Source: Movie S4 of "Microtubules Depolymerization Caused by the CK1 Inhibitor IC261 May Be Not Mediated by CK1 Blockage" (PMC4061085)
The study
The authors examine what IC261, a small molecule widely used to inhibit the kinases CK1δ and CK1ε, does to cultured mammalian cells, including their microtubules, internal membranes and cell cycle.

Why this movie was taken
It looks at cells in or entering mitosis given a high dose of IC261, alone or with taxol, a microtubule-stabilising drug. CV-1 monkey kidney cells stably express EYFP-tubulin, which marks microtubules and also unpolymerised tubulin. Live fluorescence microscopy in a flow-through chamber; the grey scale appears inverted (darker = more signal). Four panels: top left, DMSO solvent control (labelled 1:1000; caption says 0.125%); top right, 50 µM IC261; bottom left, 10 µM taxol first, then taxol plus 50 µM IC261; bottom right, 50 µM IC261 first for 10 min, then IC261 plus 10 µM taxol. Treatment starts at 0 min, taxol pre-treatment at −10 min by the caption; labels can show a drug earlier, and exact switch times at bottom right are unsure. Printed clock −29 to 30 min, apparently 1 min per frame; bottom right first reads −20 min. No scale bar.

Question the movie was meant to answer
Does IC261 alter the microtubules of mitotic cells, and does taxol given before or after it make a difference?

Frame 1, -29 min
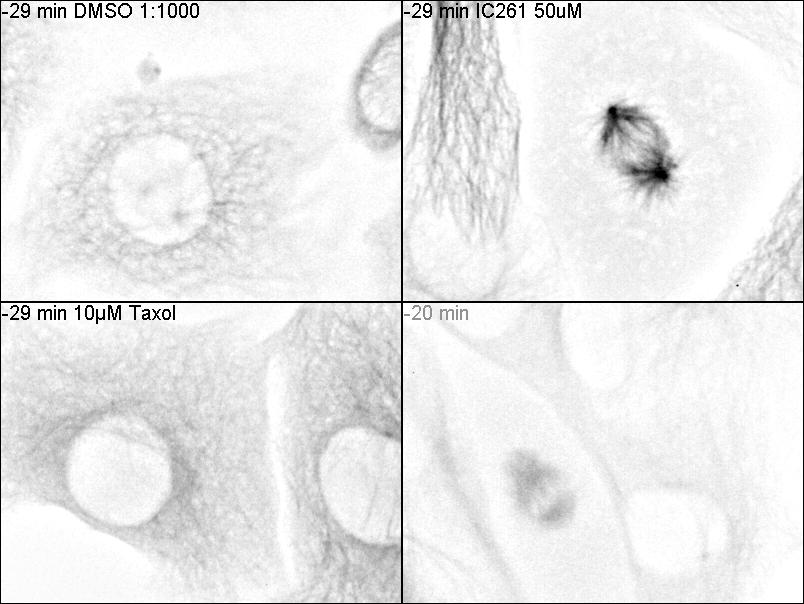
These CV-1 cells build their microtubules from αβ-tubulin dimers, and EYFP-tubulin reports both the polymer and the soluble pool. In interphase the microtubules form a long-lived network through the cytoplasm. On entering mitosis the cell dismantles that network and, once the nuclear envelope opens, builds a bipolar spindle whose microtubules capture and align chromosomes. In mammalian cells spindle microtubules typically turn over within tens of seconds to minutes, so a spindle persists only while new polymer replaces what is lost. A drug that blocks assembly should therefore collapse it quickly, whereas taxol binds the polymer and resists its disassembly. The experiment asks whether IC261 acts on this balance, and whether the order of the drugs matters.

All panels are still before time zero, so the drug names probably announce treatments to come. The cell destined for IC261 has a bipolar spindle, probably near metaphase, with two focused poles, short asters and tubulin haze filling the cytoplasm, while its interphase neighbour keeps dense, long microtubules. The bottom-right cell also has a spindle, blurred by focus, with a paler midzone probably occupied by chromosomes. The DMSO and taxol cells still have round nuclei that exclude tubulin, so their envelopes are intact; they are in interphase or perhaps prophase.

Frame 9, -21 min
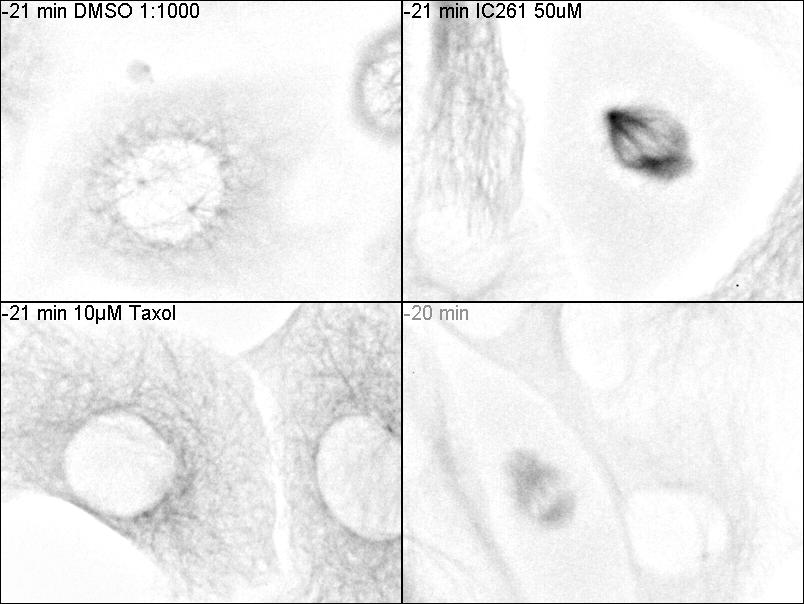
The DMSO cell is moving through prophase, before any drug effect is expected. Two tubulin foci, probably centrosomes building asters, show over the nuclear disc from −28 min as focus shifts onto the nuclear surface, and their spacing grows by about 40%. Peripheral microtubules thin into a diffuse tubulin haze, and the remaining polymer gathers in short arrays around the nucleus. The disc stays paler than the cytoplasm, so the envelope probably still keeps soluble tubulin out.

The cell destined for IC261 keeps its bipolar spindle for these eight minutes without entering anaphase, so polymer gain still matches loss. One pole stays sharp while the other broadens and its astral fibres fade, probably because the spindle tilts out of focus. Its interphase neighbour also fades while keeping its filaments, more like defocus or bleaching than disassembly.

One taxol-panel cell starts drawing polymer toward its nucleus: its perinuclear signal rises from about 1.2 to 1.9 times that of the outer cytoplasm. It may be preparing for mitosis, though early taxol exposure could contribute; its neighbour's network is unchanged. The bottom-right cell is a held image at −20 min, so its stillness says nothing about spindle stability.

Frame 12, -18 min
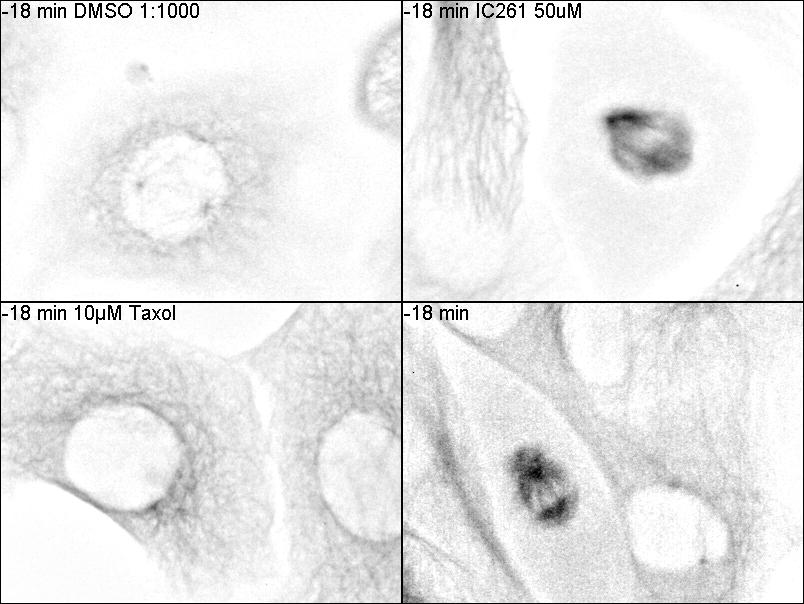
The DMSO cell continues through prophase, and its two centrosomes move steadily apart over the nucleus, widening their spacing by about a quarter in three minutes to roughly two-thirds of the nuclear width. In other mammalian cells, kinesin-5 drives this separation while dynein helps tether and position the centrosomes on the envelope (PMC7262599), which sets up the future spindle poles. The nuclear disc stays paler than the cytoplasm, so the envelope probably still keeps out most soluble tubulin.

The cell awaiting IC261 keeps its spindle without entering anaphase. The spindle looks rounder and its sharper pole softens, more likely from continued tilting than from net loss of polymer.

The bottom-right cell is now imaged live and holds a bipolar spindle for these few minutes. Fine microtubule bundles cross its paler midzone, probably passing between or ending on chromosomes; its apparent strengthening comes from the display.

The left taxol-panel cell keeps drawing microtubules in around its intact nucleus, until the perinuclear signal is about 2.6 times that of the thinning outer network. This resembles the prophase retreat of the DMSO cell's network, so it is probably heading into mitosis too. Its neighbour's interphase network does not change.

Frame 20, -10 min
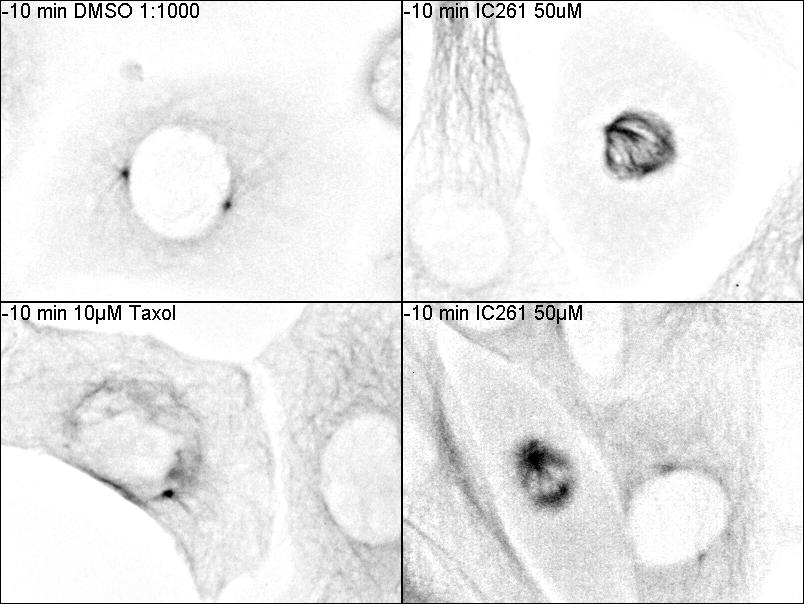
The left taxol-panel cell is entering mitosis. Its perinuclear gathering of polymer peaks around −15 min, as a centrosomal focus strengthens beside the nucleus. Between −13 and −11 min the smooth nuclear boundary gives way to a ragged rim of tubulin that pushes inward, so the envelope is probably breaking down. A blurred tubulin patch over the nucleus close to that focus, visible since about −18, is probably the second centrosome lying out of plane. By the caption taxol arrives only now, but earlier exposure could also promote perinuclear bundling.

The DMSO cell is in late prophase and completes its centrosome separation: spacing grows by about half, until the two compact centrosomes flank the nucleus across its full width. Its cytoplasmic network has dissolved further into haze, and the nucleus still excludes tubulin.

The cell awaiting IC261 shows robust, probably kinetochore-attached bundles as focus returns, supporting the tilt reading; its late rounding probably does too. The bottom-right cell's label now reads IC261, but its spindle remains bipolar, with no collapse yet. Its neighbour, with an intact nucleus, also carries a tubulin focus on each side of that nucleus, probably separated centrosomes, so it may be in late G2 or prophase.

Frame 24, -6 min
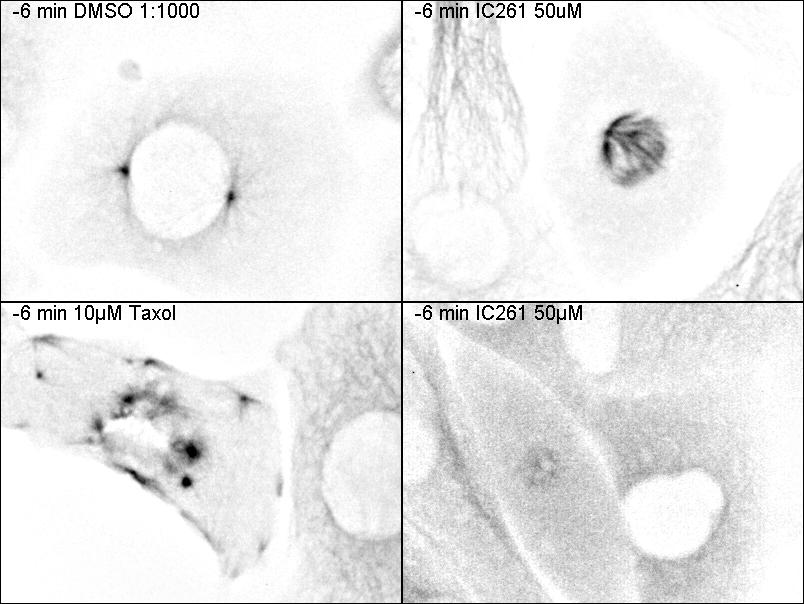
IC261 has now tipped the spindle's balance toward disassembly in the bottom-right cell. Its bipolar array is intact at −9 min, has lost about 70% of its spindle signal by −8, and leaves only a faint tubulin remnant by −6. The neighbour's two perinuclear foci fade over the same minutes, so its centrosomes probably lose their microtubules too. Filaments in other neighbouring cells also blur into haze, suggesting broader microtubule loss, though weaker contrast and focus may contribute. A spindle that turns over this fast would disappear within a minute or so if assembly were blocked. The top-right cell, still before its treatment time, keeps its spindle.

In the taxol cell, tubulin leaves the haze and condenses into dense foci. A second focus sharpens beside the first at −9, probably the other centrosome, followed by others around the nuclear region and at the cell edge. Taxol favours assembly even away from centrosomes, and in other mitotic cells dynein gathers such microtubules into asters. Its interphase neighbour keeps its network, so mitotic cytoplasm probably matters.

The DMSO cell's centrosomes extend clearer asters around a still-intact nucleus.

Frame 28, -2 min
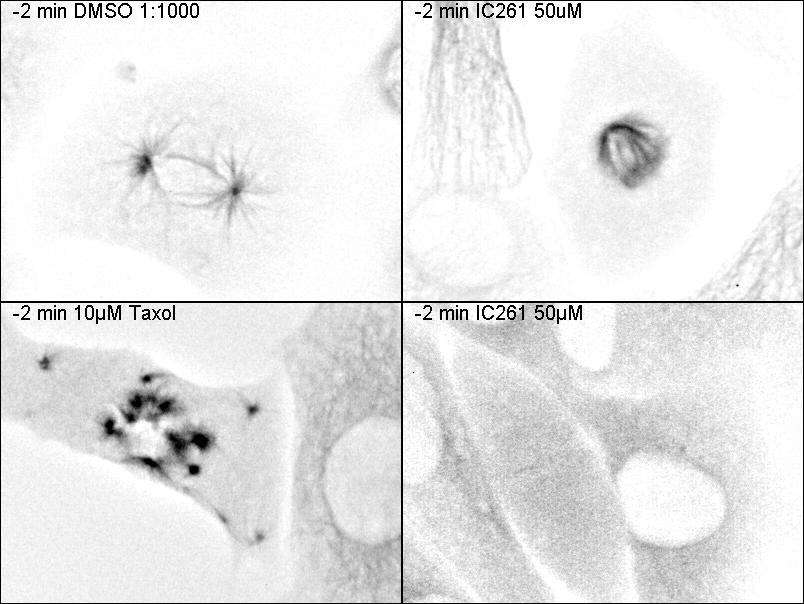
The DMSO cell opens its nuclear envelope and enters prometaphase. Soluble tubulin seeps into the nucleus from about −5 min, erasing most of its contrast with the cytoplasm by −4. The asters then grow quickly, and by −2 microtubule bundles arch between the poles around a paler core, probably the chromosomes. The poles also move slightly closer together, so inward pulls probably now outweigh outward push. In other cells, envelope opening likewise gives centrosomal microtubules access to kinetochores and chromatin-released assembly factors.

In the taxol cell, diffuse perinuclear polymer and streaks at the cell edge shorten into compact asters, and two peripheral foci merge by −2. This fits motor-driven clustering, probably by dynein, of stabilised microtubules; many asters surround a pale, probably chromosomal region, with no bipolar spindle.

In the bottom-right cell, the last spindle remnant fades by about −3 and does not regrow, so assembly probably remains blocked under IC261. The top-right cell, still untreated, keeps its tilted spindle.

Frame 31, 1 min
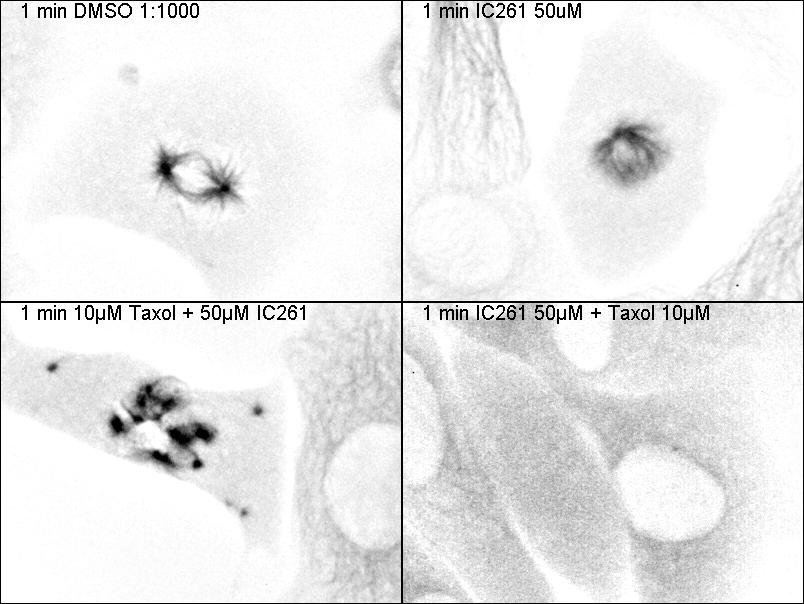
The DMSO cell is compacting its prometaphase spindle. Its poles draw together to about two-thirds of their earlier spacing, the long astral microtubules shorten, and the arched bundles thicken around the pale, probably chromosomal core. A few filament pieces left in the cytoplasm suggest the last long microtubules are being lost. In other cells, mitotic kinase activity makes microtubules shrink more often, while kinetochore capture and motors draw polymer inward. The shortening began before time zero, so the solvent need not explain it.

The top-right spindle persists one minute into its labelled IC261 exposure. Its bundles look shorter and less distinct, but tilt could explain this; the bottom-right spindle also outlasted its label change briefly before collapsing.

The taxol cell's asters become rounder with fewer rays, and one moves inward along the cell edge, supporting motor-driven clustering. IC261 has only just been added, so their survival is not yet a test. The bottom-right cell regrows no clear polymer with taxol newly present.

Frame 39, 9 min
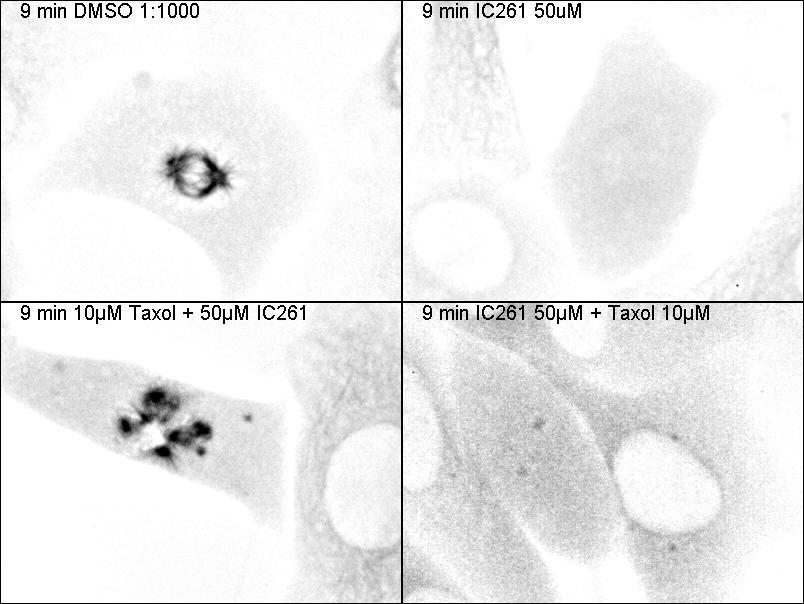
IC261 now dismantles the top-right spindle, repeating the bottom-right collapse. The spindle is still intact at 3 min, loses about three-quarters of its signal within the next minute, and is gone by 6, leaving diffuse tubulin. The interphase neighbour loses filaments more gradually and keeps sparse, wavy ones at 9 min, so slower-turnover microtubules probably outlast spindle polymer; fading or focus may exaggerate their loss.

In the taxol-pretreated cell, the central asters survive the same exposure, so prior stabilisation largely protects polymer. Peripheral foci weaken or disappear, perhaps through partial disassembly or movement out of focus.

Taxol added after IC261 permits only slight recovery. In the bottom-right neighbour a tubulin focus reappears at the rim of its intact nucleus by about 1–3 min, and a second on the opposite side by about 8, probably its centrosomes rebuilding short microtubules. Two small foci emerge in the mitotic cell from about 4–5 min and strengthen by 9. They mark limited assembly, perhaps at centrosomes, but rebuild no spindle.

The DMSO cell's poles draw together only slightly more, by about a tenth by 3 min, and then hold their spacing while thicker, probably kinetochore-attached bundles fill out a compact barrel, without anaphase; solvent alone causes no collapse.

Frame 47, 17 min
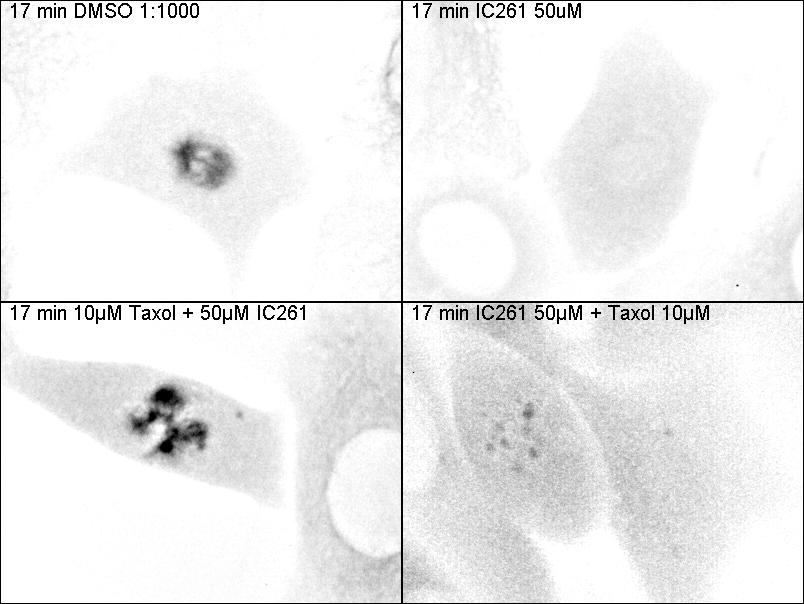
The bottom-right neighbour enters mitosis despite IC261. Between about 12 and 15 min soluble tubulin fills its previously empty nucleus until it no longer stands out from the cytoplasm, while another nucleus in the same view stays empty, so its envelope has broken down rather than slipped out of focus. Its two foci, probably centrosomes, stay on either side at almost unchanged spacing and dim by 17, probably with a focus shift.

Taxol is meanwhile restoring assembly at many sites in the first mitotic cell. Its two clear foci at 12 min become roughly eight or nine by 17, clustered loosely in the cell centre. Two centrosomes cannot account for so many, so the centrosomal reading covers at most some of them. Taxol probably stabilises short microtubule seeds near chromosomes, but these foci organise no spindle.

With IC261 alone, the mitotic cell regrows no spindle. A faint, paler rounded zone in its centre is probably where chromosomes exclude soluble tubulin. The interphase neighbour's residual filaments fade further.

The taxol-pretreated asters still resist IC261 and pack slightly closer, consistent with continued motor-driven clustering.

The DMSO spindle persists without anaphase. Its blurring pole probably reflects tilt or focus rather than disassembly, since neighbouring cells' filaments sharpen.

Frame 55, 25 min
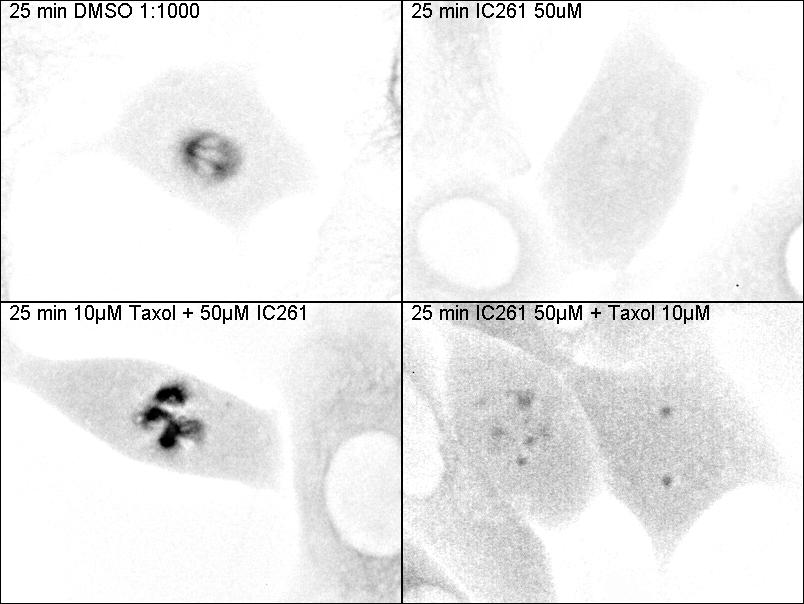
The newly mitotic cell in the bottom-right panel draws its two foci together. They are bright again at 18 min with no tubulin-free nucleus between them, still as far apart as before, and by 25 have lost about two-fifths of their spacing while the cell edges retract. They are probably centrosomes with short, taxol-stabilised microtubules; with little polymer to hold them apart, cell contraction or residual motor pulling could draw them together. The first mitotic cell still has scattered foci, the largest growing short ray-like extensions, but builds no spindle.

With IC261 alone, the mitotic cell rebuilds no spindle. One weak tubulin focus appears beside its central zone at 25 min as that zone becomes mottled, perhaps a centrosome remnant coming into focus rather than regrowth; its interphase neighbour's filaments are reduced almost to haze. Taxol-pretreated asters persist and pack closer, while their last peripheral focus fades.

The DMSO spindle keeps its bundles arching around a pale core, with one focused pole and a broader one opposite, which fits a tilted bipolar spindle. Its cell retracts its margins as if rounding, still without anaphase.

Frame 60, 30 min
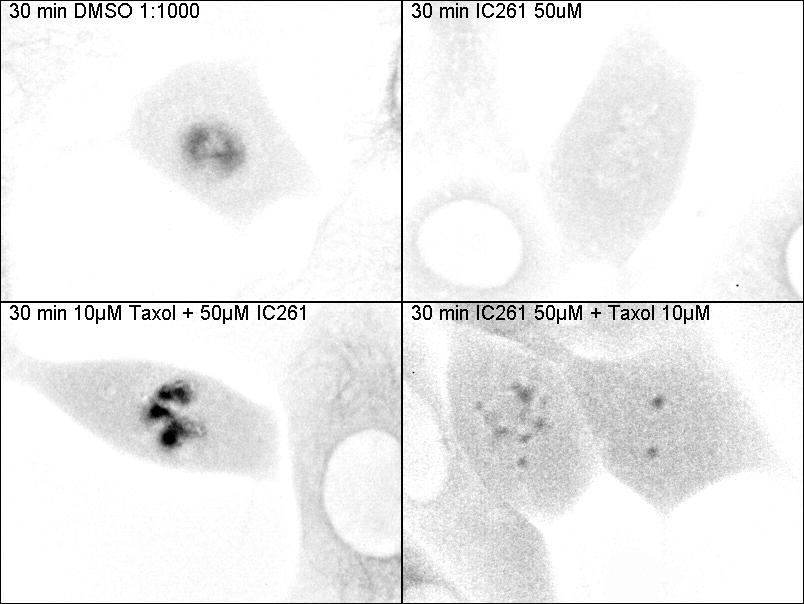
Thirty minutes into treatment, the order of the drugs still sets each cell's outcome. In the bottom-right panel, the first mitotic cell keeps tubulin polymerised at scattered sites: the largest focus carries short rays, a small outlying one persists at the edge of the group, and their combined signal is only slightly above its level at 21 min, so assembly seems to be levelling off. The newer mitotic cell's two foci lose roughly another 30% of their spacing as its lower edge retracts, so rounding probably contributes to their convergence. Neither cell builds a spindle, so late taxol rescues local assembly but not bipolar organisation.

With IC261 alone, the mitotic cell regrows no spindle. Its mottled pale centre, now clearer, probably marks unaligned chromosomes excluding soluble tubulin. Asters formed under taxol persist as a compact cluster, and their interphase neighbour keeps wavy filaments, so prior stabilisation probably protects both.

The DMSO cell continues rounding and keeps its spindle without anaphase; the last frame's blur is probably tilt or focus. Together these cells suggest IC261 blocks net microtubule assembly. They cannot show whether it binds tubulin directly, although a crystal structure places IC261 in tubulin's colchicine site (PMC7916759).

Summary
CV-1 cells constantly exchange tubulin between a soluble pool and microtubules, and a spindle lasts only while assembly matches loss. The DMSO cell shows the normal sequence: its centrosomes move apart over the nucleus from −28 min until they flank it at −10, soluble tubulin enters from about −5, and a bipolar spindle forms by −2. That spindle compacts until about 3 min and persists to 30 min without anaphase.

IC261 tips the balance toward loss. The bottom-right spindle collapses between −9 and −6 min, soon after its label changes, and the top-right spindle between 3 and 6 min; each loses about three-quarters of its signal within one minute. Both leave diffuse tubulin, while the top-right interphase neighbour loses filaments more gradually.

The taxol-panel cell gathers polymer around its nucleus, enters mitosis between −13 and −11 min and forms many asters by −2. These survive IC261 to 30 min while packing into a compact central cluster, though peripheral foci disappear. Taxol given after IC261 allows only small foci, emerging in the mitotic cell from about 4–5 min and numerous by 17. They persist to 30 min without organising a spindle. Its neighbour breaks down its nuclear envelope between about 12 and 15 min and holds just two foci, which then converge.

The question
The movie answers clearly for these cells: IC261 removes spindle microtubules, and drug order changes the outcome. The two collapses (−10 versus −2 min bottom right; −2 versus 17 min top right) contrast with the persistent DMSO spindle. Taxol given first largely protects polymer (−2, 17 and 30 min), but as asters rather than a spindle. Taxol given second restores only local assembly (17 and 30 min).

The answer is partial in other respects. Each condition follows one or two cells at different mitotic stages, switch times at bottom right are uncertain, and only one high dose is shown. The movie cannot tell direct tubulin binding from kinase inhibition, although a crystal structure places IC261 in tubulin's colchicine site (PMC7916759).

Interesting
1. After late taxol, the first mitotic cell forms many foci but its neighbour only two. Assembly may start near chromosomes or spindle remnants in the first, and at centrosomes in the second. Time since envelope breakdown may also matter: in the study's Movie S3, a cell in 3.2 µM IC261 without taxol has two foci at breakdown and gains central ones about ten minutes later. Taxol is therefore not strictly required for such foci at that lower dose. The difference is clear; its cause is a guess. Labelling centrin, γ-tubulin and kinetochores would test it.

2. That neighbour loses its nuclear boundary in IC261 plus taxol, and from 18 to 30 min its two foci lose about three-fifths of their spacing. Mitotic entry tolerates severe microtubule loss here, while contraction or residual motor pulling probably draws the foci together. In U2OS cells with kinesin-5 blocked before envelope breakdown, centrosome convergence needs both microtubule polymerisation and myosin activity (PMC7262599). Convergence and envelope breakdown are clear; the force is not. Inhibiting myosin II or dynein would test it.

3. Sparse, wavy interphase filaments outlast the spindle under IC261 alone at 9 min, and are almost reduced to haze by 25. They may be slow-turnover, perhaps acetylated, microtubules. Confidence is moderate, because bleaching and focus affect visibility. Photoactivated tubulin could measure their turnover, and staining for acetylated tubulin after IC261 could identify the survivors.

